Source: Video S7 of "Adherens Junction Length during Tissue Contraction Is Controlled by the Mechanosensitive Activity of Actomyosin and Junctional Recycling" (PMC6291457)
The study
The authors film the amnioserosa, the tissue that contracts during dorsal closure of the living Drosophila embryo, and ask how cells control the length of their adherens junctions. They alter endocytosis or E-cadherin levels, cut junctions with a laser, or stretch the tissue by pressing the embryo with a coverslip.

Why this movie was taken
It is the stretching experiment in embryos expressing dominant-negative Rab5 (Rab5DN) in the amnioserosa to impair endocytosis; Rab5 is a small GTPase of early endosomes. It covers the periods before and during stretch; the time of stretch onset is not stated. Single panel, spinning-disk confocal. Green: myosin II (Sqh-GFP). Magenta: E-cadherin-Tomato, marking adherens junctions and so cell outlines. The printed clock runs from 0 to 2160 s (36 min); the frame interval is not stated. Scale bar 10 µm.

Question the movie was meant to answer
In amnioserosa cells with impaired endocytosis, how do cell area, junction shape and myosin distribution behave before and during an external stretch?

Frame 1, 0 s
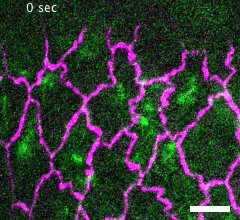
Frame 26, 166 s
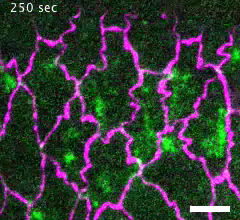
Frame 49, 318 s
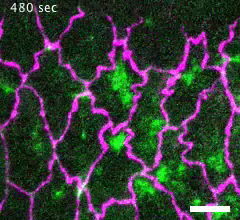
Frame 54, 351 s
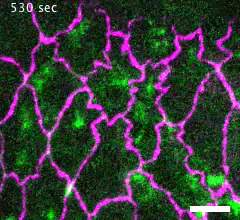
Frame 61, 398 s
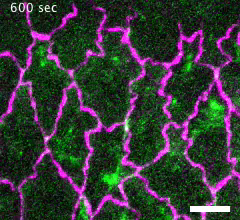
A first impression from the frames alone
One junction keeps a hinge of fixed direction through contraction, relaxation and stretch. Seen in frames: a V-shaped notch sits in the middle of this border from the first frame, and in almost every later view up to 1350 s of stretch it points into the lower neighbour. It becomes shallow or sharp with contraction, and it flattens near 290 s after stretch, but it returns at about the same place pointing the same way (380-410 s onward). The direction stays the same when either cell contains the myosin. Inference: a border buckling freely under changing forces would be expected to flip sometimes. A fixed direction suggests a pinned point or intrinsic curvature, for example an E-cadherin cluster, a membrane fold or a permanent cortical attachment on one side. Impaired endocytosis might let such a site persist. A simple geometric bias toward the narrow cell could also do it.

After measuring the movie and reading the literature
A kink in one cell border keeps its direction
In a ruffled fly-embryo tissue, one cell border stays kinked toward the same neighbour for more than half an hour of pulses and stretching, and the broad bends of other ruffled borders also last for minutes, so this kink is probably a strong example of a common behaviour and not a special hinge.

Amnioserosa cells expressing Rab5DN have more junction than they need, and their borders ruffle. The first reader picked one short border with a V-shaped notch that always points into the cell below. Tracing it in every frame confirms this: down in 100 of 100 frames before stretch and 134 of 136 during stretch to frame 246. The two exceptions are shallow, and the kink remains visible as a step. After frame 246 the rule weakens to 84%. The notch wanders along the border (0.58 +/- 0.10 of its length), and its direction does not depend on which cell holds more myosin.

Two inferences of the reader do not hold as stated. First, a freely buckling border would have had little chance to flip: at its flattest reliable point it kept about a third of its curvature, already in the old shape. Second, persistence does not need blocked endocytosis. In single embryos, 24 of 24 ruffled borders with extra E-cadherin and 7 of 7 in unstretched WT also resemble their own shape of 240 s before more than its mirror image.

Is the border special? Probably not, though it is among the steadiest. In the same movie 15 of 16 ruffled borders before stretch and 10 of 10 during it beat their mirror image at 480 s. A harder comparison with other borders is passed by 10 of 16 and 7 of 10. When the broadest bends are removed, only 0 of 16 and 2 of 10 pass it. So broad bends last, while long memory of fine ripples is not shown. Three borders even lost or reversed their mean pattern between the two periods.

Cause is untested. A fold that is never pulled out is the simplest reading. The expected erasure by strong straightening has the right trend (old direction recovered in 11 of 17 strong versus 41 of 49 mild flattenings) but is not significant (p=0.17). Cell geometry may have chosen the side; force balance at the two ends disagrees. A molecular pin cannot be judged because the display is near saturation. In the paper's Figure 1D one half of a cut ruffled border keeps its zigzag and the other half straightens.

The source paper measures straightness, including in the stretch figure of its supplement, and says that ruffles survive stretch; in what I read and viewed it does not follow single folds. The nearest paper, on histoblasts (PMC11175506), describes lasting folds there and transient wrinkles in the amnioserosa. What is left as new is modest: broad amnioserosa bends can outlive several pulses, in one embryo per condition.

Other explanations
1. Geometric bias from the cells' shape: about 20% as the sole cause, and may well have picked the side. For: the long-lived part of the pattern is the broad part; force balance at the two ends gives a mean downward angle in 96% of frames. Against: the right end alone predicts slightly up (-10 deg; down in 22%), both ends agree in only 18%, and the angle does not track depth (r=-0.06).
2. A local pinned point (E-cadherin cluster, membrane fold, one-sided anchor): about 12%. For: apex brighter than the arms in 92% of frames (243 versus 224 of 255) and the kink survives the upward bow. Against: display close to saturation, sharp bends blur bright, and the position wanders. Untested at molecular level.
3. Persistence caused by Rab5DN: not supported. Unstretched WT (7 borders) and E-cadherin overexpression (24) show the same at 240 s; the WT sample is small and was not matched for straightness.
4. Myosin in one cell sets the direction: not supported (r=0.005).
5. Artefact: about 3%. No repeated frames outside the title card; tracing checked on overlays.

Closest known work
PMC11175506 (opened, passages): nearest known. Histoblast junctions fold, the lobules last for hours and hardly relax after a cut, so the authors infer plastic stabilisation. Same: bent junctions with a lasting shape. Different: another tissue and cause; it describes amnioserosa wrinkles as dynamic, on scales of seconds to minutes. Left as new: the direction record of one amnioserosa border over more than 38 min of imaging, and counts showing that broad bends last 4-8 min or more.
PMC6291457 (source, opened): ruffles survive stretch, no fold identity.
PMC9385638 and PMC11500814 (abstracts only): slack contacts maturing into straight ones; vertex model with memory of junction strain. Neither treats bend direction.

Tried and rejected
- Sign of largest deflection for all borders: unsuitable for borders with several folds; several stay constant there too (15/17 0.98, 9/12 1.0, 17/30 0.99) and many do not (0.5-0.8).
- Claim that memory is lost on straightening: dropped after pooling (p=0.17).
- Claim that all ripples persist: dropped after removing broad modes.
- Force balance at the ends: conflicting.
- E-cadherin at the hinge: near-saturated display.
- Constant junction length with moving ends: rejected, length follows end distance (r=0.93).
- Stretched WT: segmentation failed in several cells.
- Closure movie: blurred borders, coarse folds only.
Borders within an embryo share cells and are not independent.

